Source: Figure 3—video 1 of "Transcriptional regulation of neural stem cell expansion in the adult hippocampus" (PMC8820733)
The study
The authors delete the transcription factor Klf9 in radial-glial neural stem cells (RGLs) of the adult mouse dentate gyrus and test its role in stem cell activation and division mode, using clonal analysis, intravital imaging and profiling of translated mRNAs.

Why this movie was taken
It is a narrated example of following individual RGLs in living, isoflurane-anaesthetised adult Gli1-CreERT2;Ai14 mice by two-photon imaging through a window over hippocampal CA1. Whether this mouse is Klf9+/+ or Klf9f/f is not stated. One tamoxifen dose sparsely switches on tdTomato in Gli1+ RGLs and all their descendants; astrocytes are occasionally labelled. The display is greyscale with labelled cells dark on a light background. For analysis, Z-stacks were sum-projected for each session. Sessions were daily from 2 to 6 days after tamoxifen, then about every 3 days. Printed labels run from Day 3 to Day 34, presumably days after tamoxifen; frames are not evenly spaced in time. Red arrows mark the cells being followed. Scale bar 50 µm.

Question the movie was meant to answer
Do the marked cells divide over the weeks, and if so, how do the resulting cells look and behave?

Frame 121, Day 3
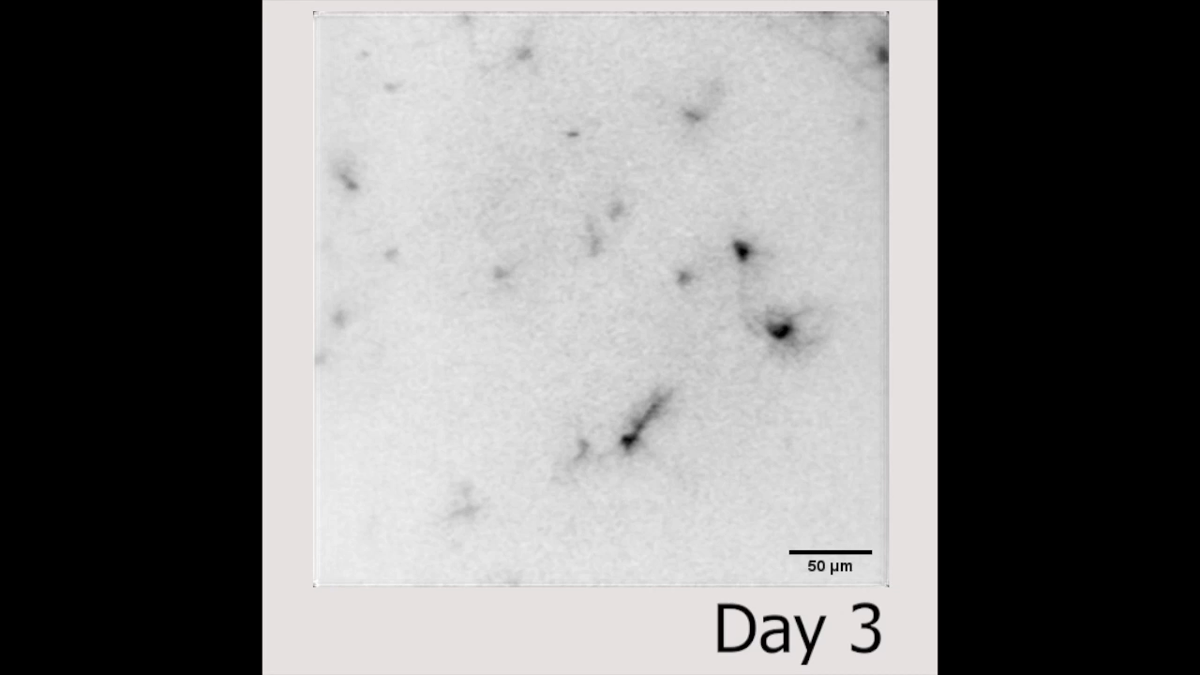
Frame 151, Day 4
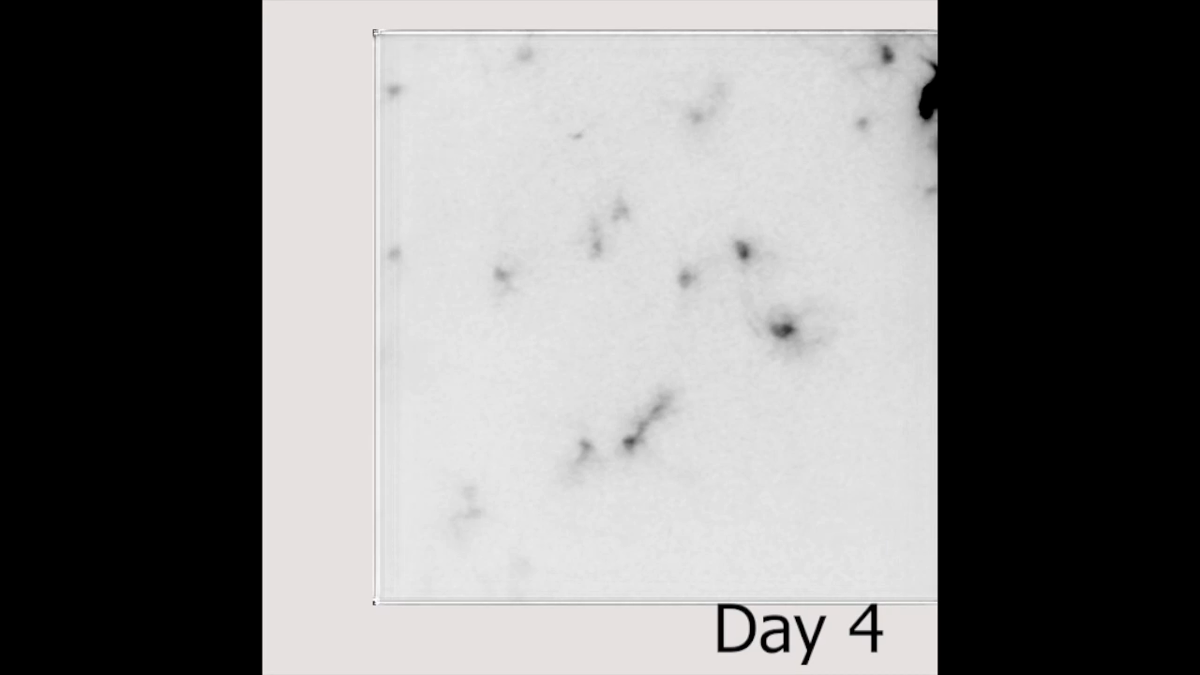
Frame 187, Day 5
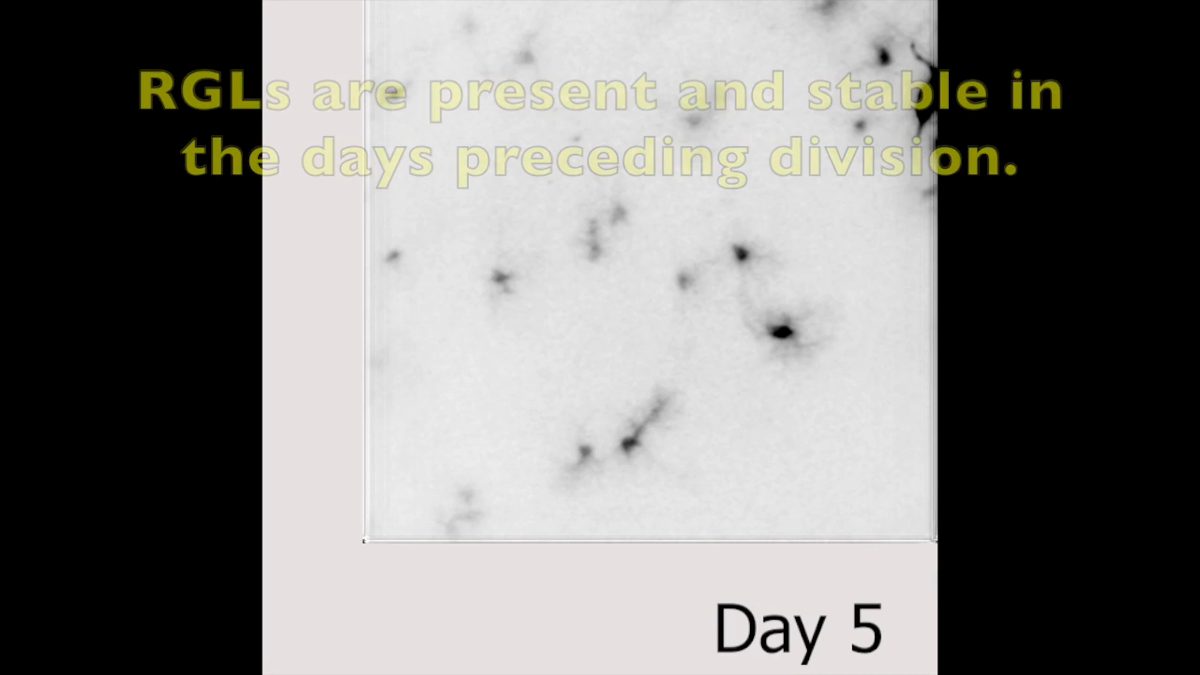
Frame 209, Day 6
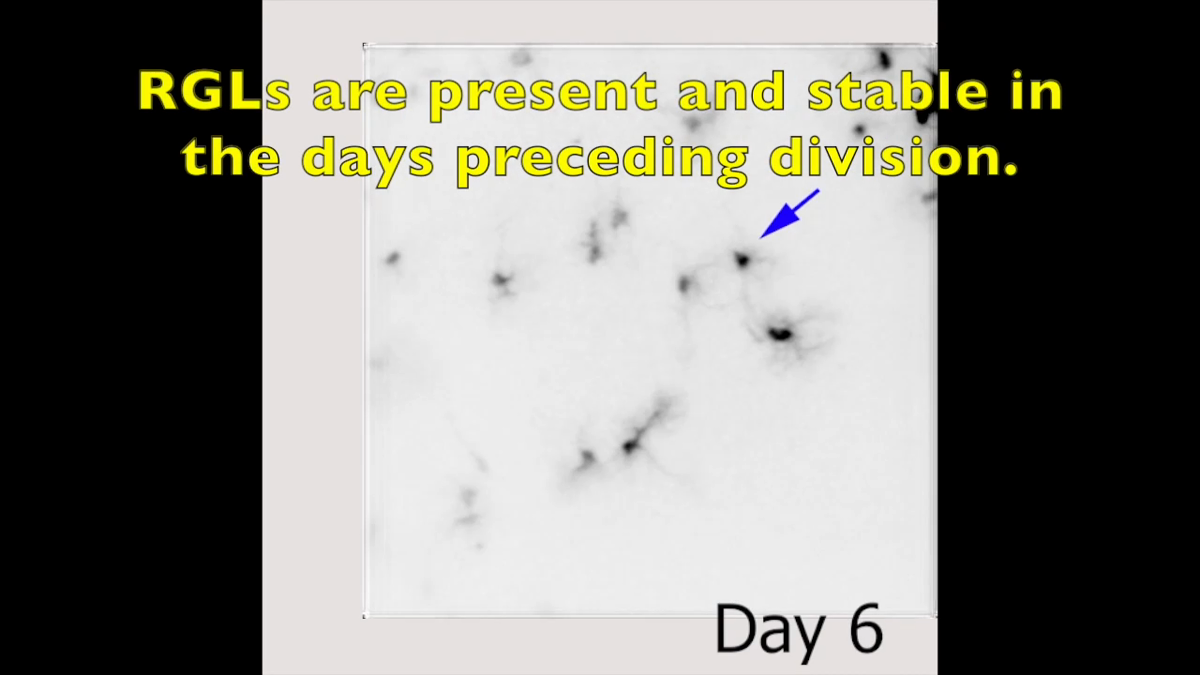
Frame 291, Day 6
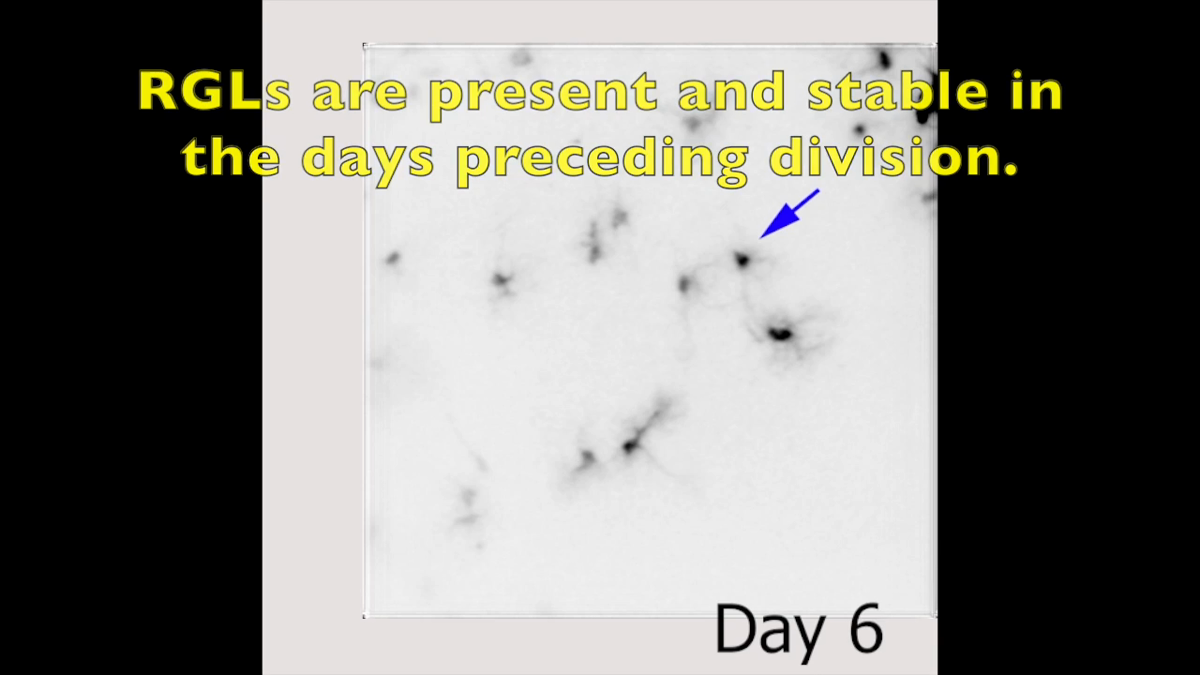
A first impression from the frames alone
Progeny of the first clone line up along a corridor partly marked by a thin process before division. Seen: from Day 3 to Day 6 a faint curved process already runs between the arrowed soma and the haloed cell. After the clone expands, its bodies form a nearly continuous chain along that route on Day 18. On Day 21 the route holds thick strands, and on the other side it continues as a trunk toward the brush-arbored cell. By Day 24 the strands are largely gone and separate somata remain, several of them beside the haloed cell. Known: adult-born dentate neuroblasts are reported to migrate tangentially along blood vessels. Inference: the mother's own process, a neighbour's process or an unlabelled vessel may guide the daughters, so the haloed cell's companions would be directed arrivals. Day 21 has a different contrast, so strand thickness is less reliable than the route itself.

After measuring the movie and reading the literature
Newborn brain cells line up, then scatter
In one of the two followed stem cell families in a living mouse hippocampus, some offspring briefly lined up close to thin fibres that were there before the stem cell divided, while others left in other directions, and the movie cannot show whether anything guided them.

Whether anything guided these cells could not be tested: the movie has no depth, no vessel label and three-day gaps. What can be checked is the layout, in one clone. I made one image per imaging day and registered the days on static cells, with about 1-2 um residual error.

The early process is real. It leaves the lower edge of the arrowed soma and holds its position on Days 4, 5 and 6; 6% of rotated copies of its path are as bright on Day 6. It bends to the left edge of the haloed cell's arbor and does not visibly reach its soma. The later row is also real: a chain on Day 18, strands on Day 21, separate bodies on Day 24.

The match is approximate. In 2 of 3 sessions, Days 15 and 21, a ridge lies within 0-2.4 um of the early path, though it may be the surviving process. On Day 18 the chain lies 5-6 um aside, and 34% of rotated paths do as well. Against my reading, a second, weaker early ridge lies on that same side on Days 4, 6 and 9, so the chain sits between two early ridges. By Days 24-27 no match remains. The trunk toward the brush-arbored cell shows no ridge on Days 3-9 and appears on Day 12, so only one of two halves of the corridor was visible beforehand. Other progeny left up-left, down-left and right. The brightest early spoke, toward the left neighbour, carried no comparable chain. Only 1 of the 2 arrowed clones formed a chain; the other scattered, judged by eye.

The simplest account, about 60% likely, is normal dispersal plus early process growth, flattened by the sum projection. A vessel track stays open: the two Day 21 strands flank the extension of the trunk, and linear dentate vessels have been proposed to ease such migration. Process guidance is weakened, not excluded, since cell bodies could touch a process 5 um away. Companions of the haloed cell may be arrivals or its own daughters.

The source reports daughters migrating away but, in the passages and figures checked, no route. The one other movie opened shows static daughters and cannot test the claim. The nearest study opened measures newborn-cell migration without such a comparison in the passages read. Sun 2015 could not be opened. I score this as one loosely matching example of known behaviour.

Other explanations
1) Unlabelled vessel as the track (about 20%). Test needed: vessel label with depth; cannot be run. For: the Day 21 trunk extended falls at x=764 at row 300, between strands at about 747 and 775; linear dentate vessels are hypothesised to ease tangential migration. Against: trunk and lower strand differ in tilt (27 and 19 degrees), joint fit rms 3.1 px.
2) Mother's or neighbour's process as guide (about 15%). Test needed: shared depth and finer time steps; cannot be run. For: 2 of 3 sessions match the main path, and a second early ridge is near the chain. Against: the Day 18 chain is off the main path, 1 of 2 bright early spokes has no comparable chain, no second clone repeats it. Bodies several um wide could still touch a process 5 um away.
3) Companions of the haloed cell are its own daughters; this concerns only the 'directed arrivals' part. Parentage is unseen at 3-day gaps, so neither version is shown.
4) Projection making separate depths look continuous (about 5%). Sum projection discards depth and contrast changes between sessions; the bodies themselves persist over sessions and are real.

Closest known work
Nearest opened: PMC10154232 (by keyword), months-long imaging of Gli1-labelled NSCs that measures migratory distance and speed of newborn granule cells; no relation to earlier processes or vessels in the passages returned. Also opened by keyword: PMC8820733 (source; motile daughters, no route); PMC13738659 (preprint; says linear SGZ vessels are hypothesised to ease tangential neuroblast migration, citing Sun 2015, and that NSC terminals contact vessels in the inner molecular layer); PMC8175746 (adult-born cells migrate tangentially and radially); PMC8583928 (vessel-related chains in the olfactory system); PMC12776475 (preprint; three-photon imaging with vessel signal, a possible test). Not opened: Sun 2015 (PMC4522763) and a remembered id for Pilz 2018 (PMC6986926); what I say of Sun comes from papers citing it. What is left as new: one clone in which early processes and a later row can be compared, with an approximate match and no tested cause.

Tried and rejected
Early against late angular profiles: rank correlation 0.78 (Day 9), 0.29, 0.63, 0.45, 0.18, 0.36, 0.48 (Day 27); positive, so not against a shared layout, but static neighbours contaminate it. Orientation histograms for a tissue-wide axis: inconclusive, static cells dominate outside the clone. Straight-line fit of trunk plus strand: rough. Day 12 path test: blurred by the bright clone, 48% of rotations as bright. First registration attempt failed on a library argument, replaced in checks. Correlation of whole-field registration fell from 0.95 (Day 9) to 0.29 (Day 34), so late days rest on landmarks. Comparison of the second clone with its own early processes was by eye only.

